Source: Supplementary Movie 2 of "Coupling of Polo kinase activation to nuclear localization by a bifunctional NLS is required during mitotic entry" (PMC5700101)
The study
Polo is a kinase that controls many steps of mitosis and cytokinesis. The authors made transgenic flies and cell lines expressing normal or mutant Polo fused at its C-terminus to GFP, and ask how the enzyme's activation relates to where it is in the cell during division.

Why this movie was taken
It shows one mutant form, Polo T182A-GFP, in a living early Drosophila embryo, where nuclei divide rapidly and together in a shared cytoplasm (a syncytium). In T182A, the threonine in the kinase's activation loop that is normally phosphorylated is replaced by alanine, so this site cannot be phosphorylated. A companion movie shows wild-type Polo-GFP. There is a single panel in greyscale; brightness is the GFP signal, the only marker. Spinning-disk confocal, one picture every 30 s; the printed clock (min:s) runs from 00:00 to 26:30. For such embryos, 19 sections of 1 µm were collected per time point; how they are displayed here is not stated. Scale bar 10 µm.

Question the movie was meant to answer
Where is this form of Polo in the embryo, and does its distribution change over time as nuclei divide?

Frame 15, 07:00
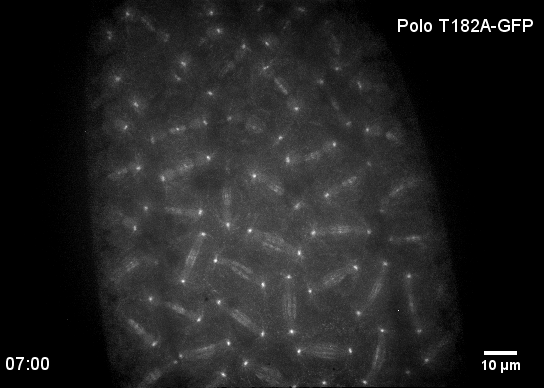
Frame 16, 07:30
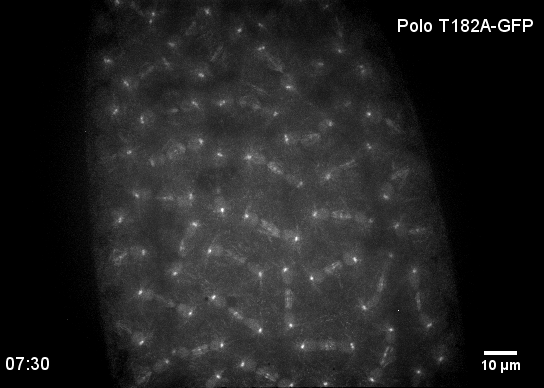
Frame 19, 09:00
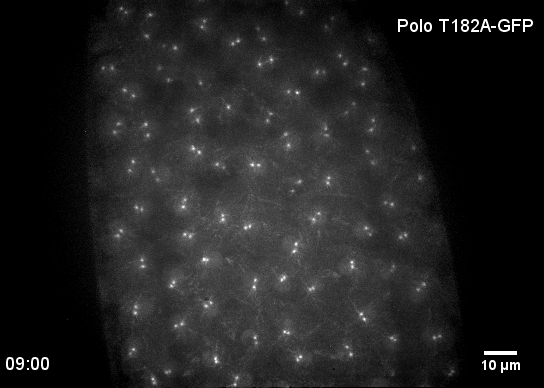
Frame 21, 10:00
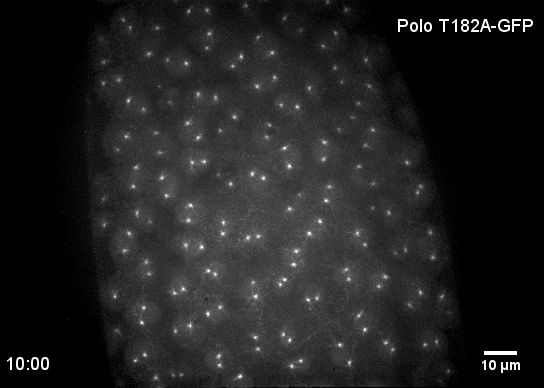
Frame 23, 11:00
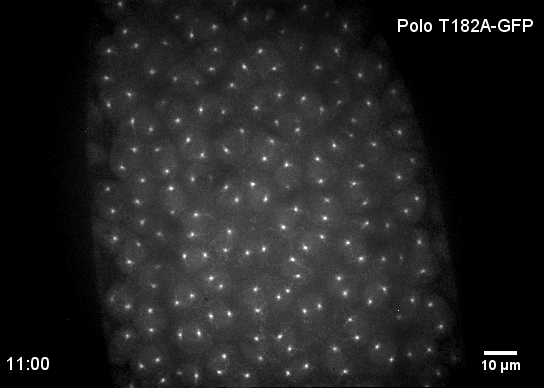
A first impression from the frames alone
T182A never builds the strong nuclear pool at mitotic exit and in interphase, although it reaches every mitotic site. Frames: at 07:30-08:00 daughter nuclei are only faint discs about 4-5 µm across beside the centrosomes. They stay faint, and lose a little contrast, as they swell to about 8-10 µm by 12:30. Centrosomes stay bright throughout. Notes: wild-type nuclei are about twice the cytoplasm at this stage. Inference: a mutation in the activation loop, not in a known import signal, changes compartment choice. Phosphorylation or the conformation it favours may expose an import signal, release a cytoplasmic anchor, or support chromatin binding. Fading during swelling would fit a small pool trapped at envelope closure and then diluted, with little import afterwards.

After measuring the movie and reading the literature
Unactivatable Polo barely enters newly formed nuclei
In the one fly embryo filmed, Polo kinase that cannot be phosphorylated at its activation site fails to fill the newly formed nuclei as normal Polo does, which is a result the authors already reported, measured and explained.

What cannot be settled here comes first. The movies show where Polo-GFP is, not how it gets there; import, export and retention were not separated by FRAP or an export block. There is one T182A embryo movie, with scaled display.

What is seen is clear early and weak late. At the end of mitosis wild-type Polo fills the daughter nuclei, while T182A nuclei are faint discs beside bright centrosomes. In early interphase 1 of 37 T182A discs exceeded 1.5 times cytoplasm, against 35 of 43 and 66 of 72 wild-type discs in two successive cycles. Nuclei picked at envelope breakdown and tracked back gave 1.06-1.12 for late-interphase T182A (n=38) and 1.37-1.82 for wild type (n=42). NLS-mutant nuclei were darker than cytoplasm.

Some results went against the first reader or my own reading. Wild type fades as nuclei swell, reaching 1.24 at the end of its second interphase, so 'twice the cytoplasm' is only an early value and late T182A differs little from late wild type. My centrosome-pair test overlapped between genotypes and failed on nuclei I could see; I withdrew it. The trapped-then-diluted idea is disfavoured, because nuclei stay slightly above cytoplasm through a several-fold growth, but out-of-focus light and uncertain late diameters stop me excluding it. T182A also does not reach every mitotic site: midbody recruitment is lost.

The source paper already holds the finding. It says T182A strongly decreases nuclear localization from karyokinesis to prophase, shows it in Fig. 1a, and plots prophase ratios in three embryos of about 1.6 wild type, 1.1 T182A and 0.75 NLS7A. Most of the suggested controls are there: kinase-dead, T182D and polo-box mutants are all nuclear. Its explanation is that phosphorylation frees the NLS from the polo-box domain. Supporting data are T182D's weaker domain binding and its NLS dependence. A limit is that the T182A kinase domain itself binds like wild type, and the authors leave room for Map205 retention.

The nearest other papers I opened restate the model or describe a related human PLK1 switch. Only the interphase time course is unprinted, from one embryo per genotype; it is a minor addition. The finding belongs to the source paper.

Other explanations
1. Small pool trapped at envelope closure, then diluted, with little import afterwards (first reader): about 15%. For: the ratio falls while discs swell. Against: dilution alone by the measured growth (4.5 to about 7 um, nearly 4-fold volume) should leave nuclei well below cytoplasm, but tracked nuclei stay at 1.06-1.12 (n=38) and r-cubed x N/C rises from 14 to 49. Not decisive: the late diameter is uncertain, r-cubed x N/C falls again to 20 at frame 28 where the fit fails, and light from cytoplasm above and below pushes any faint nucleus towards 1. 

2. Cytoplasmic/microtubule retention through Map205: about 40% as a contributor, about 10% as main cause. For: T182A on fibres; in cells T182A is kept on the central spindle and off the midbody. Against as sole cause: T182A/NLS7A is freed to the midbody yet is still not nuclear before envelope breakdown. T182A binds Map205 about as well as wild type in co-purification. 

3. Loss of kinase activity: under 3%; K54M is nuclear in embryos, while T182A keeps about half the casein activity. 

4. Loss of chromatin/target retention: about 5%; PBD-mutant nuclei are normal. 

5. Focus, haze or display scaling: under 5% for the early difference, since faint discs are visible in the plane and the authors found it at best focus in 3 embryos. For the small late difference it cannot be excluded. 

6. Expression level: unlikely; the paper states similar levels. I could not test it from scaled movies.

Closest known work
PMC5700101 (source, opened): the same embryo experiment, result, controls and mechanism. Left over as new: only the interphase time course, i.e. that the ratio falls in both genotypes. 

PMC6119860 (2018 review of mitotic entry, opened at passages): restates that T182 phosphorylation exposes the NLS; no new embryo data seen. 

PMC8755526 (human PLK1, opened at passages): T210 phosphorylation breaks dimers, allowing importin binding and nuclear entry in G2; related switch, different system. 

PMC4462105 (not opened; abstract opening only): human Plk1 activity seen first in the nucleus. PMC4210448 (2014, T182A and Map205 in cytokinesis): tried, not in the open collection. One search on nuclear dilution in syncytial embryos found no direct match among titles and abstracts.

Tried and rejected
Centrosome-pair midpoints: failed on late wild-type and NLS7A nuclei, so dropped as evidence. Long optical-flow back-tracking to telophase: only 15 T182A seeds and poor placement; replaced by short back-tracking from NEB. LoG discs late in T182A: at noise floor. Wild-type LoG rows at frames 12-14 ignored because the spot mask removes small bright nuclei; area segmentation used instead. First scale-bar script failed on greyscale NLS7A files. Trapping-then-dilution: disfavoured, not excluded.

